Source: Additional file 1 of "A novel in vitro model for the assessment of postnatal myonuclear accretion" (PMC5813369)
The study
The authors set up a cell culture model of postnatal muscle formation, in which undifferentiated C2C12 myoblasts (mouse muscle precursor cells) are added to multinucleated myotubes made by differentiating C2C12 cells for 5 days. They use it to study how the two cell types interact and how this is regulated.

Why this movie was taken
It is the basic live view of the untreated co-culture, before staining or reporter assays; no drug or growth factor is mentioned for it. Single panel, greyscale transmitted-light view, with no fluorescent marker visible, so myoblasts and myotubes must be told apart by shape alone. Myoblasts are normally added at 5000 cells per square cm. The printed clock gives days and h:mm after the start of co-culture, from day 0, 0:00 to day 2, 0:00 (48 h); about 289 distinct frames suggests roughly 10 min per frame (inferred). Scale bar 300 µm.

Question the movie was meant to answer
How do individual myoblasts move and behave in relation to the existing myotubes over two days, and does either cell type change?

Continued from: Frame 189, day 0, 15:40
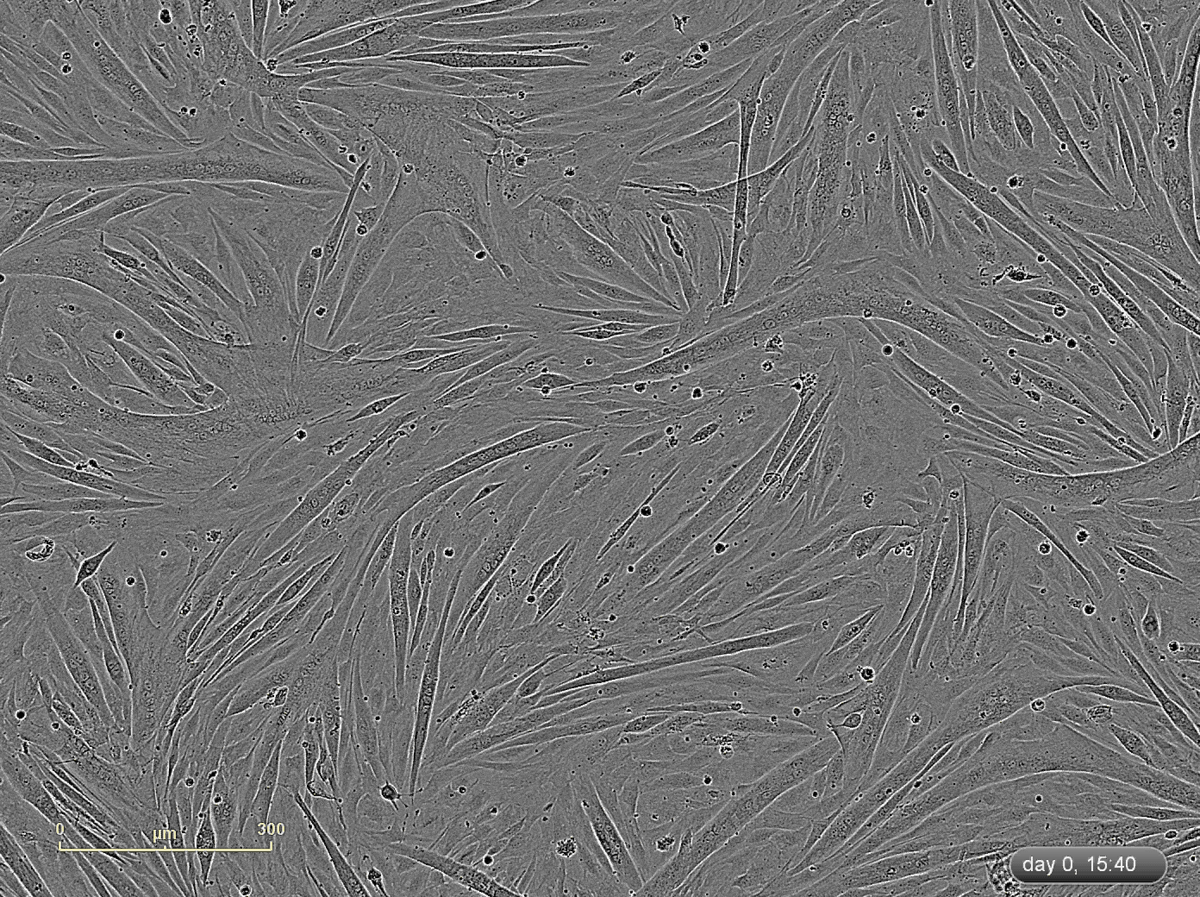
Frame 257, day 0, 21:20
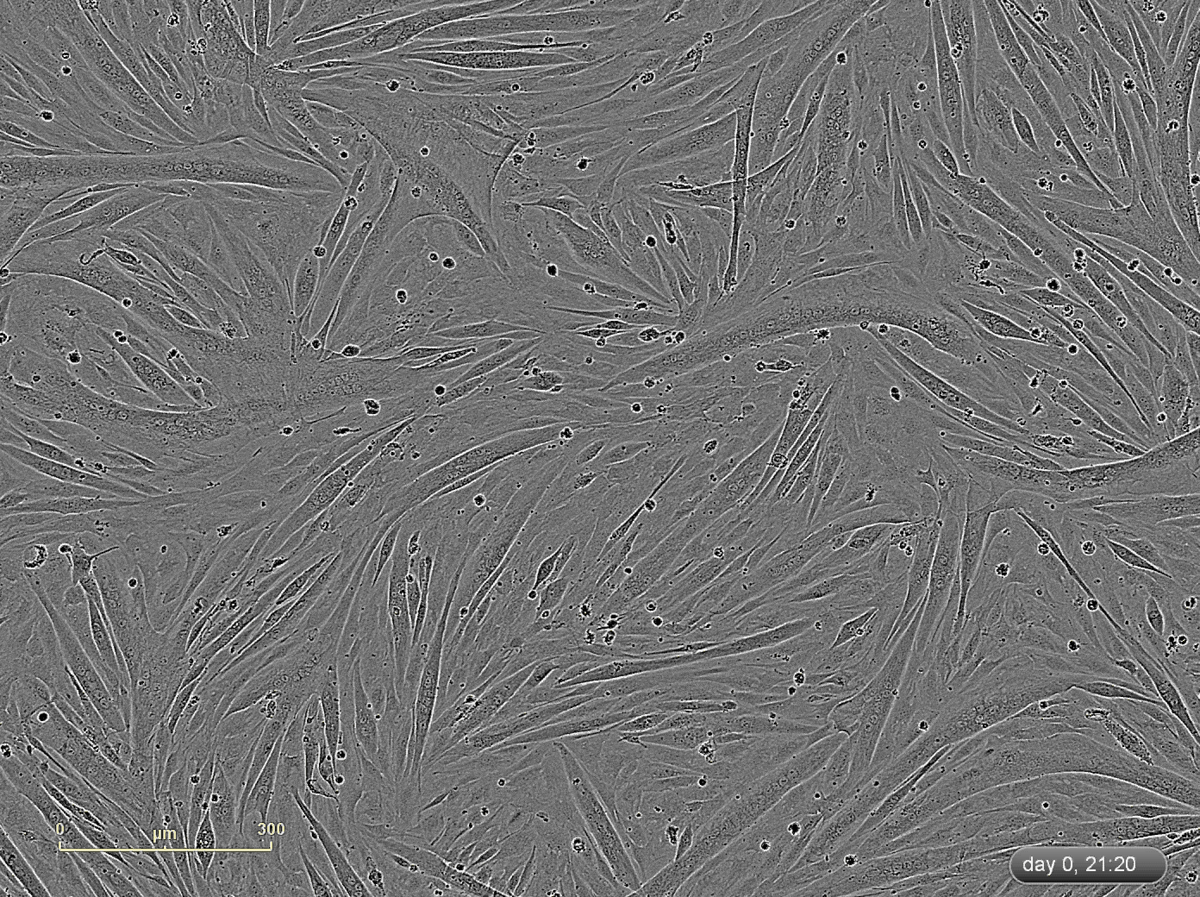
Division becomes rare among the unfused cells, while the branched myotube reorganizes its interior. Only two clear cleavages are visible in nearly six hours. One is above the branched myotube, where a spindle rounds by 20:25, separates into two bodies at 20:45 and is flat again by about 21:15. The rounded cell at lower left pinches, becomes two-lobed and flattens between 16:20 and 16:45, probably another division. This decline fits daughters leaving the cycle before differentiation, though no cell-cycle marker reports it.

Inside the branched myotube, nuclei that lay scattered in its broad centre come to be seen in single file along the tube by about 18:00–21:20. In other muscle cells, microtubules and their motors are implicated in spacing nuclei along the long axis (PMC6013246), so this is probably maturation of the existing myotube; new nuclei cannot be recognized.

Between the branched and long right-hand myotubes, a dark, angular cell draws in its arms after 17:20, shifts about 50 µm along the tubes and becomes a compact round body by 20:00, so it is probably dying or detaching. The wormlike remnants it leaves exposed were there hours before it, so they are not its own debris. Refractile round cells are more numerous.

The tapered tube reaches the underside of the branched myotube, but their boundary persists. At lower right, two slender tubes seem aligned end to end, a possible fusion site, although membrane continuity cannot be resolved.

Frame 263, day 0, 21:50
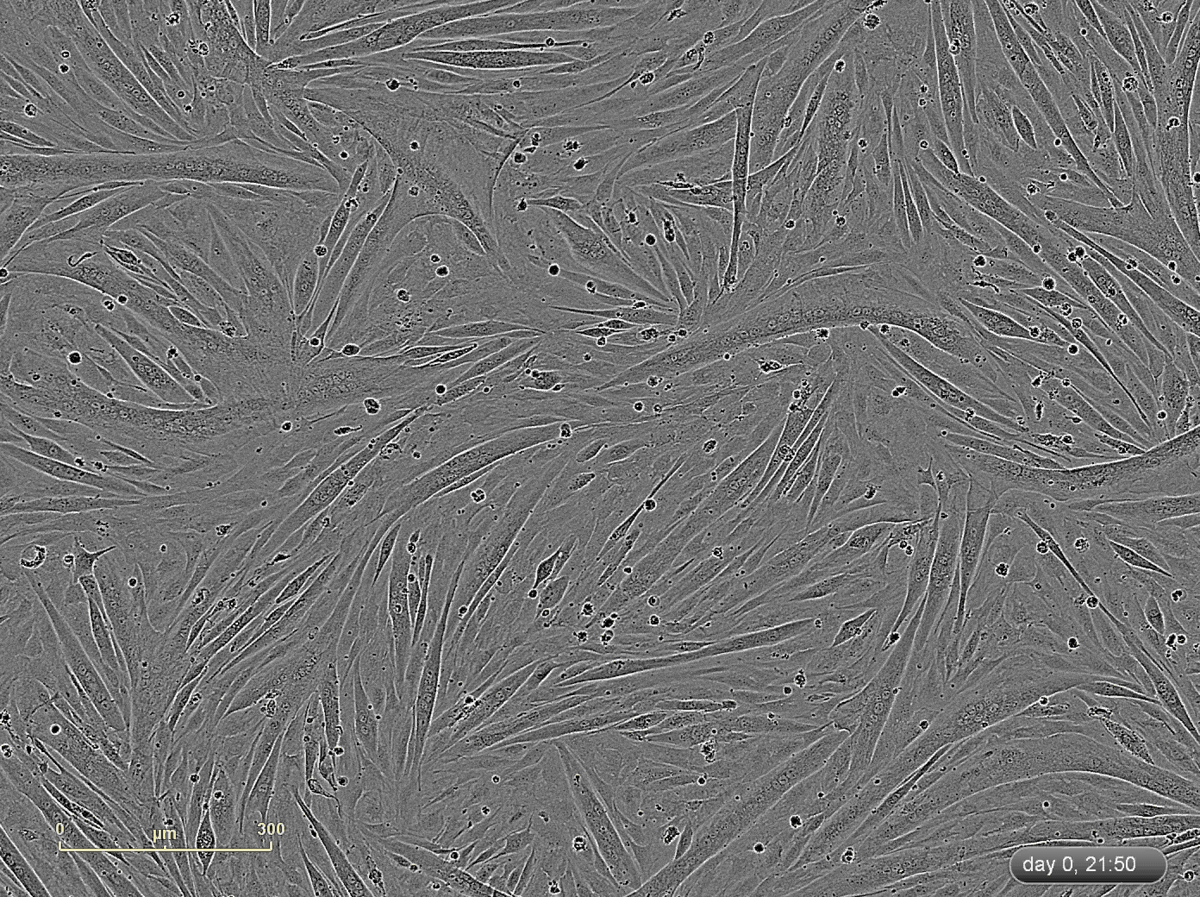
The culture is almost steady over this half hour, as expected when myotubes remodel over hours while loose or dying cells can change within minutes. The branched myotube, the long right-hand tube and the tapered tube keep their outlines, and the boundary beneath the branched myotube persists, so their contact has not progressed to visible fusion. Small whole-field shifts come and go and are not migration.

The clearest change is just below the branched myotube, where an elongated, lobed refractile body draws into a more compact form by 21:50. Cortical contraction in a blebbing or dying cell could do this, but so could a loose clump rearranging; no clean split into daughters supports division. The apoptotic-looking remnants between the branched and long myotubes persist, with some rearrangement of the wormlike pieces, so clearance is not complete. Spindles alongside the myotubes stay distinct, again giving no sign of nuclei being added.

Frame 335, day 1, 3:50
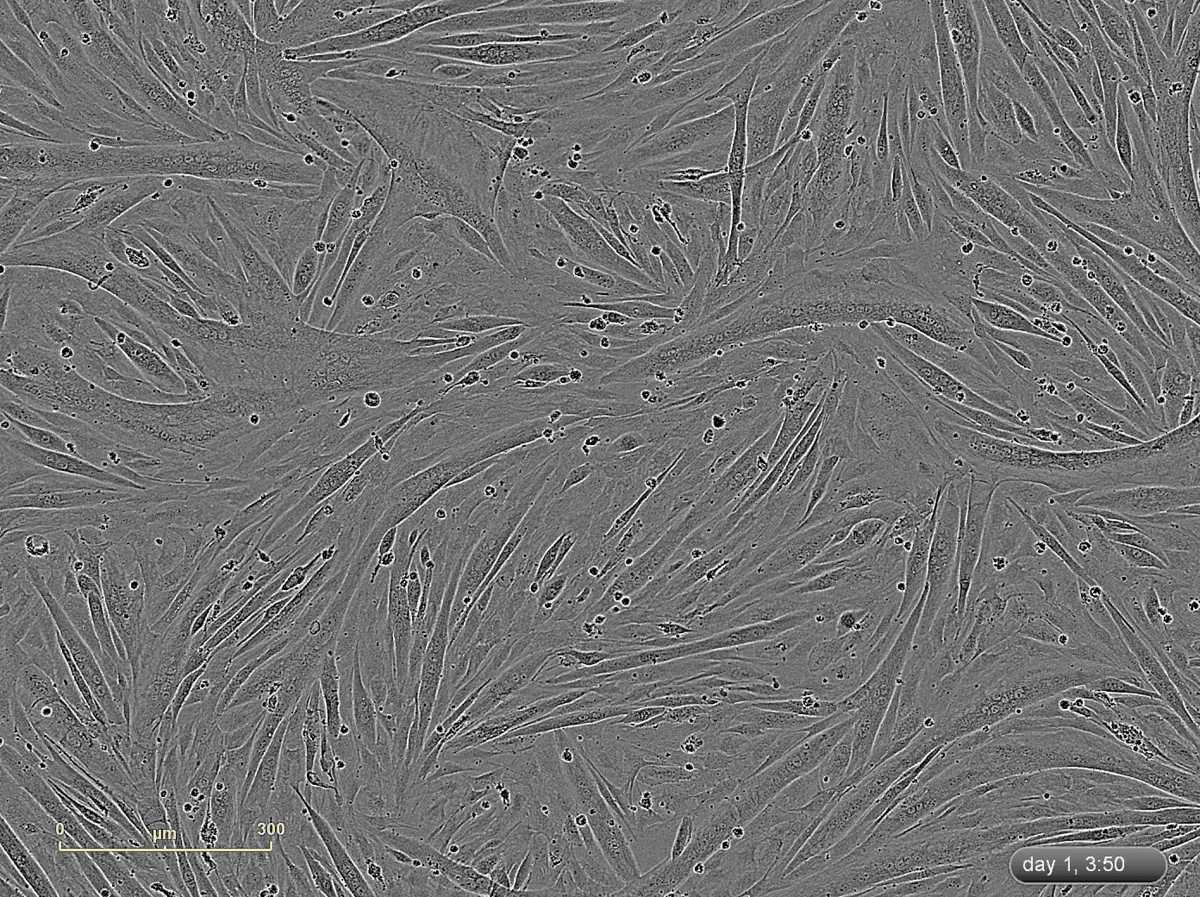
Myotubes and flat cells keep renegotiating their hold on the dish, while dead-cell clearance lags behind. Along the upper edge of the branched myotube, a thin sheet is drawn into a sharp, folded margin by about 0:50 on day 1, then flattens into a broad, pale margin by 3:50. The earlier retraction was therefore probably not one-way: contraction and new adhesion may alternate there, although the sheet could be an overlapping flat cell. At far left, the long horizontal myotube's inner end withdraws by roughly 30 µm.

The wormlike apoptotic remnants right of the branched myotube persist throughout, suggesting slow removal. At lower right, a granular oval becomes a larger cluster of refractile bodies, probably another cell breaking up. The stellate cell at far lower left loses its dark, branched form, perhaps by spreading.

The tapered tube still abuts the branched myotube across a distinct boundary. Spindles alongside it also remain separate, so nuclear accretion is still not demonstrated.

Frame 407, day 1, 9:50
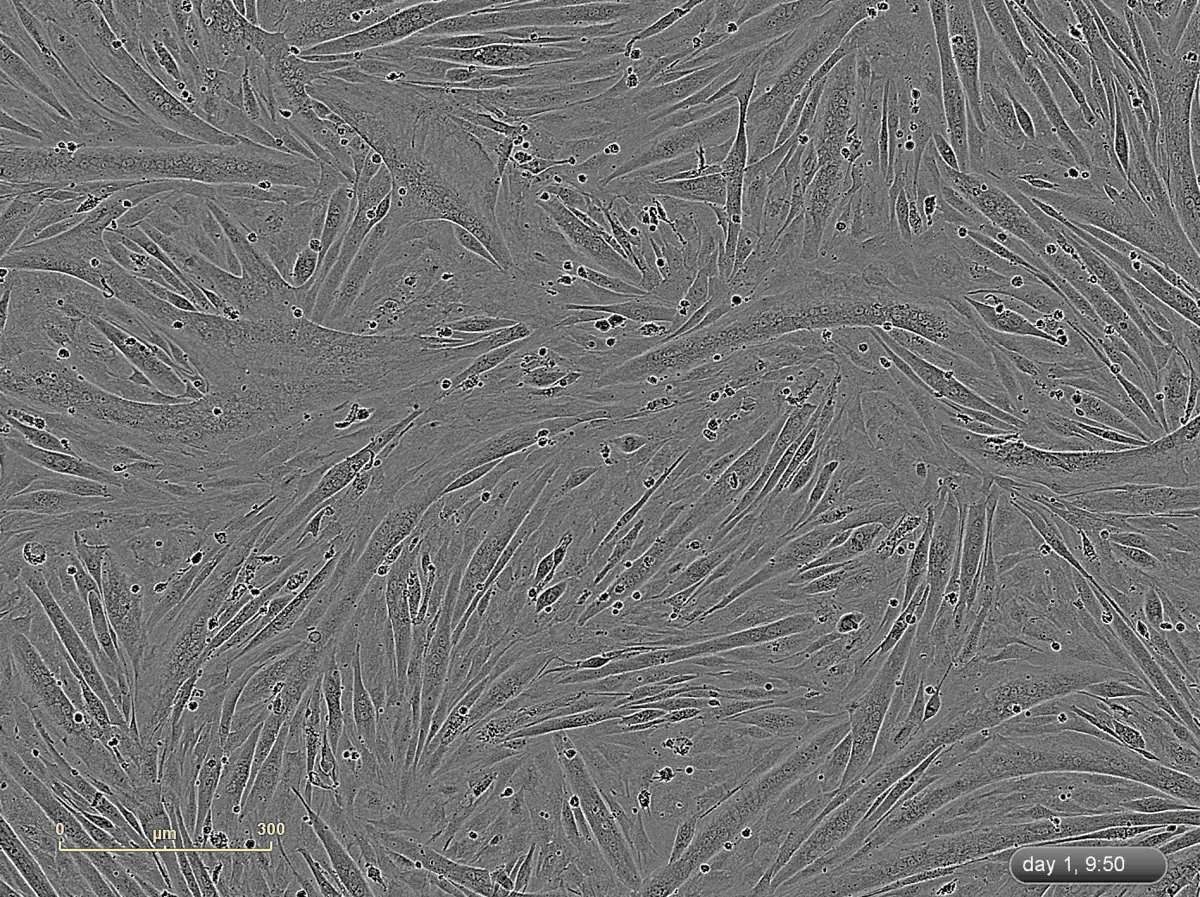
Myoblasts and myotubes keep sharing surfaces, and one contact is worth watching. On the upper edge of the curved myotube at far right, near its inner end, a refractile, lobed mass gathers by 5:50 and then flattens into a dark, granular strip along the tube by 8:50–9:50. A cell adhering and spreading on the myotube could do this, possibly before fusion, but so could dying-cell material caught at its edge or local contraction of the tube itself. No nuclear transfer can be resolved.

Below this, a dark spindle, elongated by 6:50, appears to shift about 100 µm toward and alongside a group of upright myotubes by 9:50. That directed shift fits crawling with contact guidance, and it stays separate from the tubes.

The refractile cluster at lower right shrinks after 4:50, leaving narrow, dark spindles by 9:50. Some bodies probably detached or were engulfed, so clearance can take only hours there, whereas remnants in the upper-centre gap persist. Most myotubes hold their shape.

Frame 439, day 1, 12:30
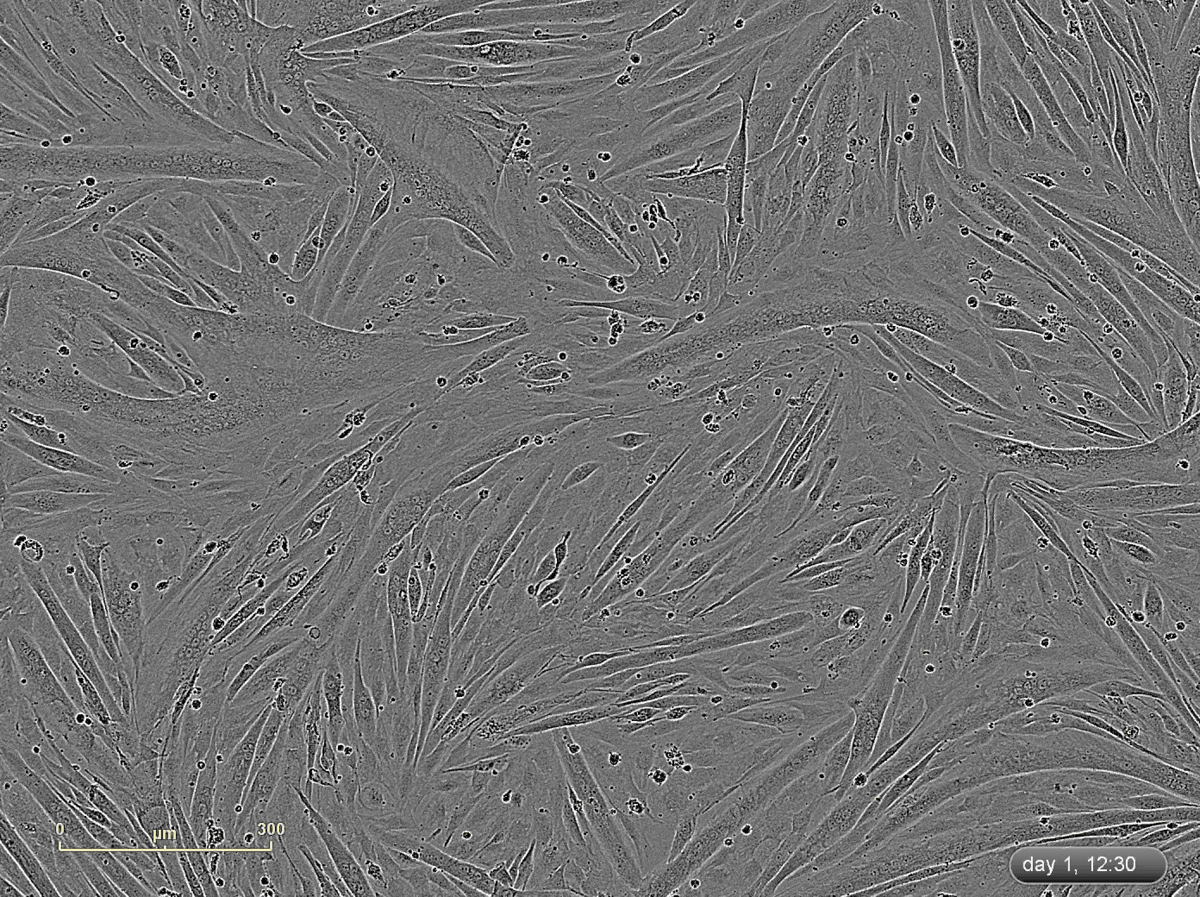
A myoblast-like cell keeps crawling along the upright myotubes at right without joining them. The dark spindle that reached this group earlier advances roughly 100 µm up its left flank over 2 h 40 min, shortening into a compact, angular form by 12:30. Actin-based protrusion with contact guidance probably drives this, and it shows that adhesion to a myotube need not lead to arrest and fusion. Below it, a tapered myotube becomes visible farther upward, either because its tip extends or because the departing cell uncovers it.

On the curved myotube at far right, the granular strip shortens toward the inner end by 11:10, then loses contrast by 12:30. An adhering cell flattening or fusing would look like this, but so would cleared debris or relaxation of the tube edge; no nuclear transfer is resolved. Below the upright tubes, a dark stellate cell withdraws its processes and shrinks by 11:10, probably detaching or dying. Most myotubes keep their form.

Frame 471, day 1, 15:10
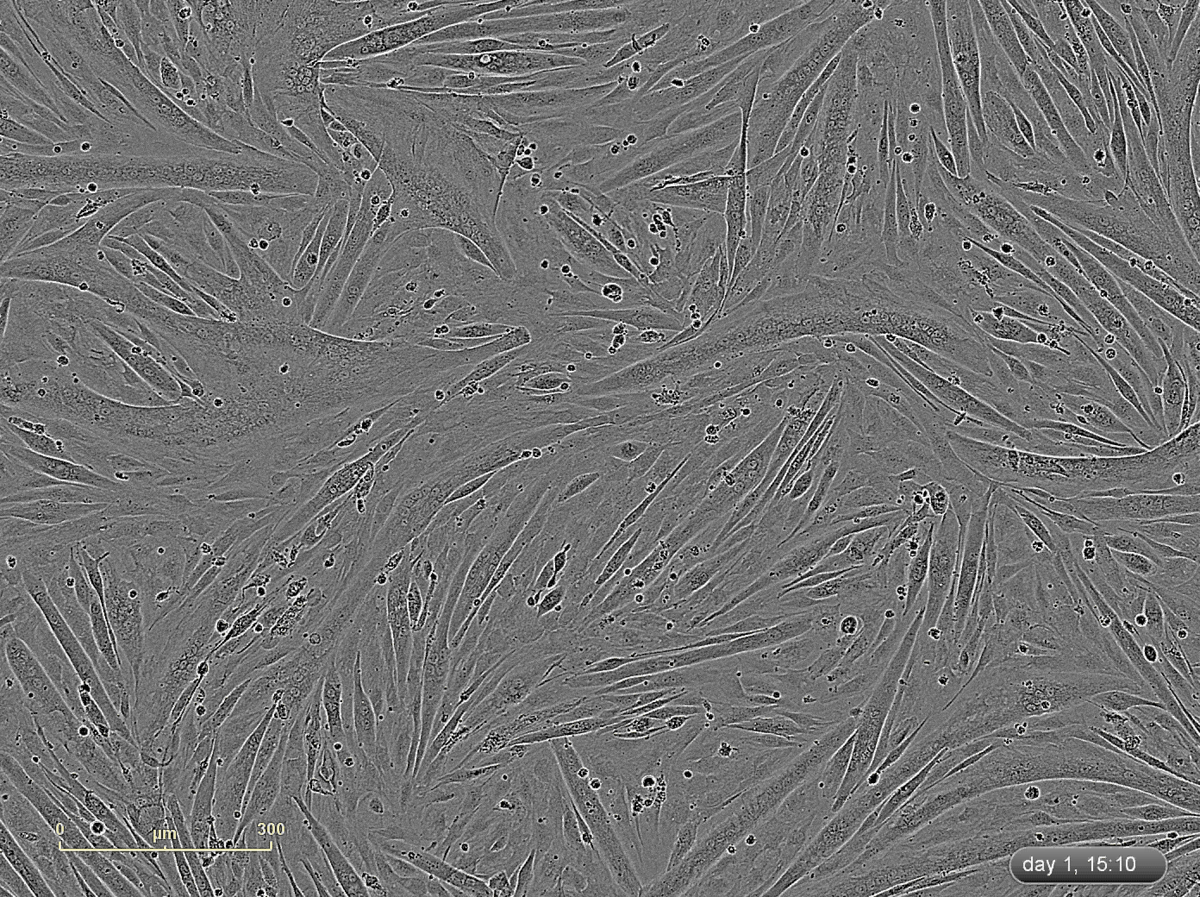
The myoblast-like cell that crawled up the flank of the upright myotubes at right reaches the end of its run and rounds up instead of joining them. It moves the last few tens of micrometres as a narrow, dark body, reaching the tube tips by about 13:50, then draws into a granular, lobed sphere over the next hour and more. The several lobes and slow contraction favour blebbing before death, but mitotic rounding or a cluster with neighbouring cells remains possible, since no clean split is seen. Below it, a broad tapered tube stays exposed, supporting the idea that the cell's departure uncovered it.

On the curved myotube nearby, dark granular patches are still present, so the fading reported at 12:30 was not lasting and gives less support to fusion. In the upper-centre gap, a slender process now reaches the upper edge of the arched myotube below, probably by protrusion along it; contact is visible, membrane merger is not. Apoptotic remnants there still persist.

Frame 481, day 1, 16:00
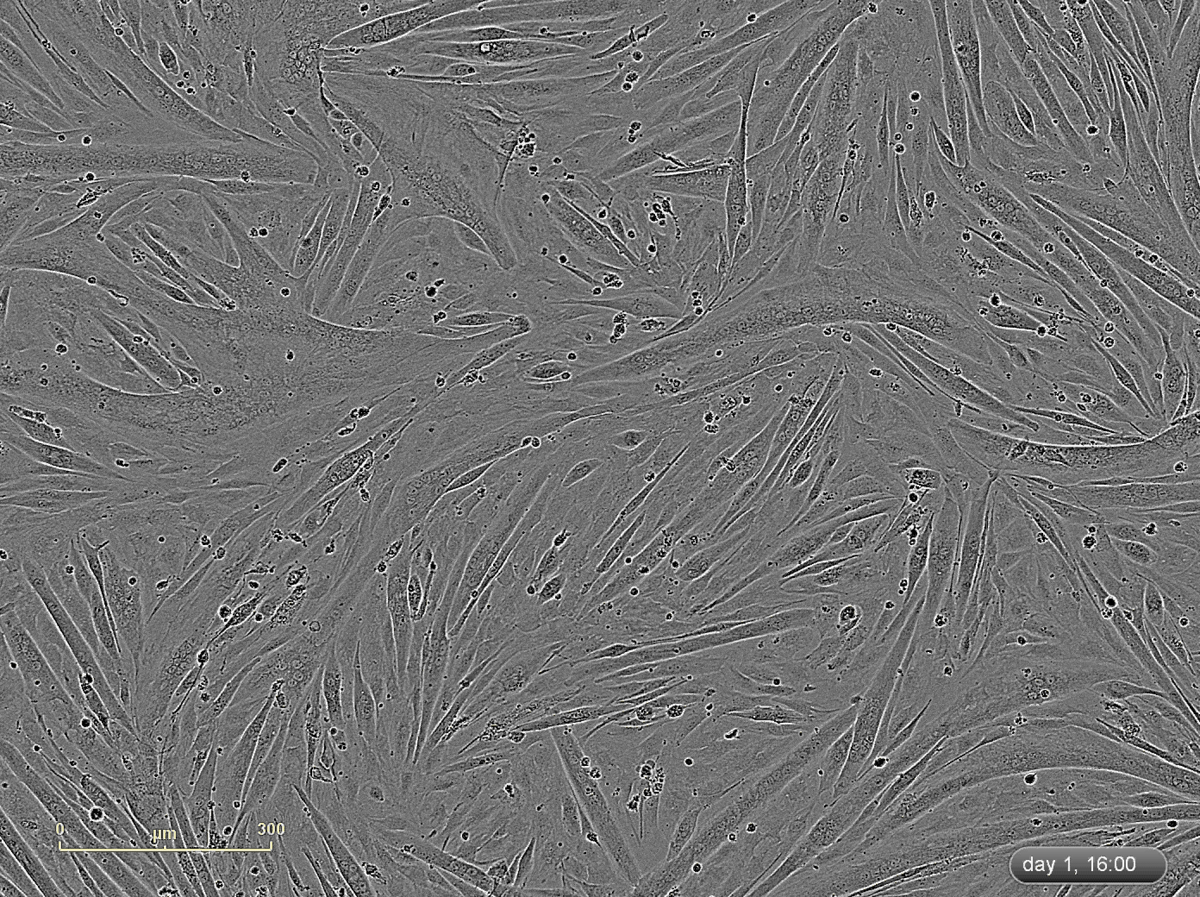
The myoblast-like cell at the tips of the upright myotubes recovers rather than dying. Its lobed sphere tilts into an oval by about 15:35, then flattens into a wedge with a thin leading edge by 15:45, a form it keeps at 16:00. Renewed integrin adhesion and actin-based protrusion probably drive this, so the earlier preference for blebbing before death now looks wrong. One cell may have rounded only temporarily, although a cluster rearranging is still possible. It spreads beside the myotubes, with no visible merger.

Along the slender tube at far right, a mononucleated cell completes mitosis. A flat spindle at 14:50 is a refractile oval with a dark central band by 15:10, two bodies at 15:20, and flat again by 15:35–15:50. Such divisions are now rare, so most unfused cells have probably left the cycle while a few have not. On the broad myotube at upper left, a dark, branched cell instead loses its long process and contracts into a refractile, lobed cluster, more like early apoptosis.

The myotubes themselves barely change, and the dark patches on the curved one persist.

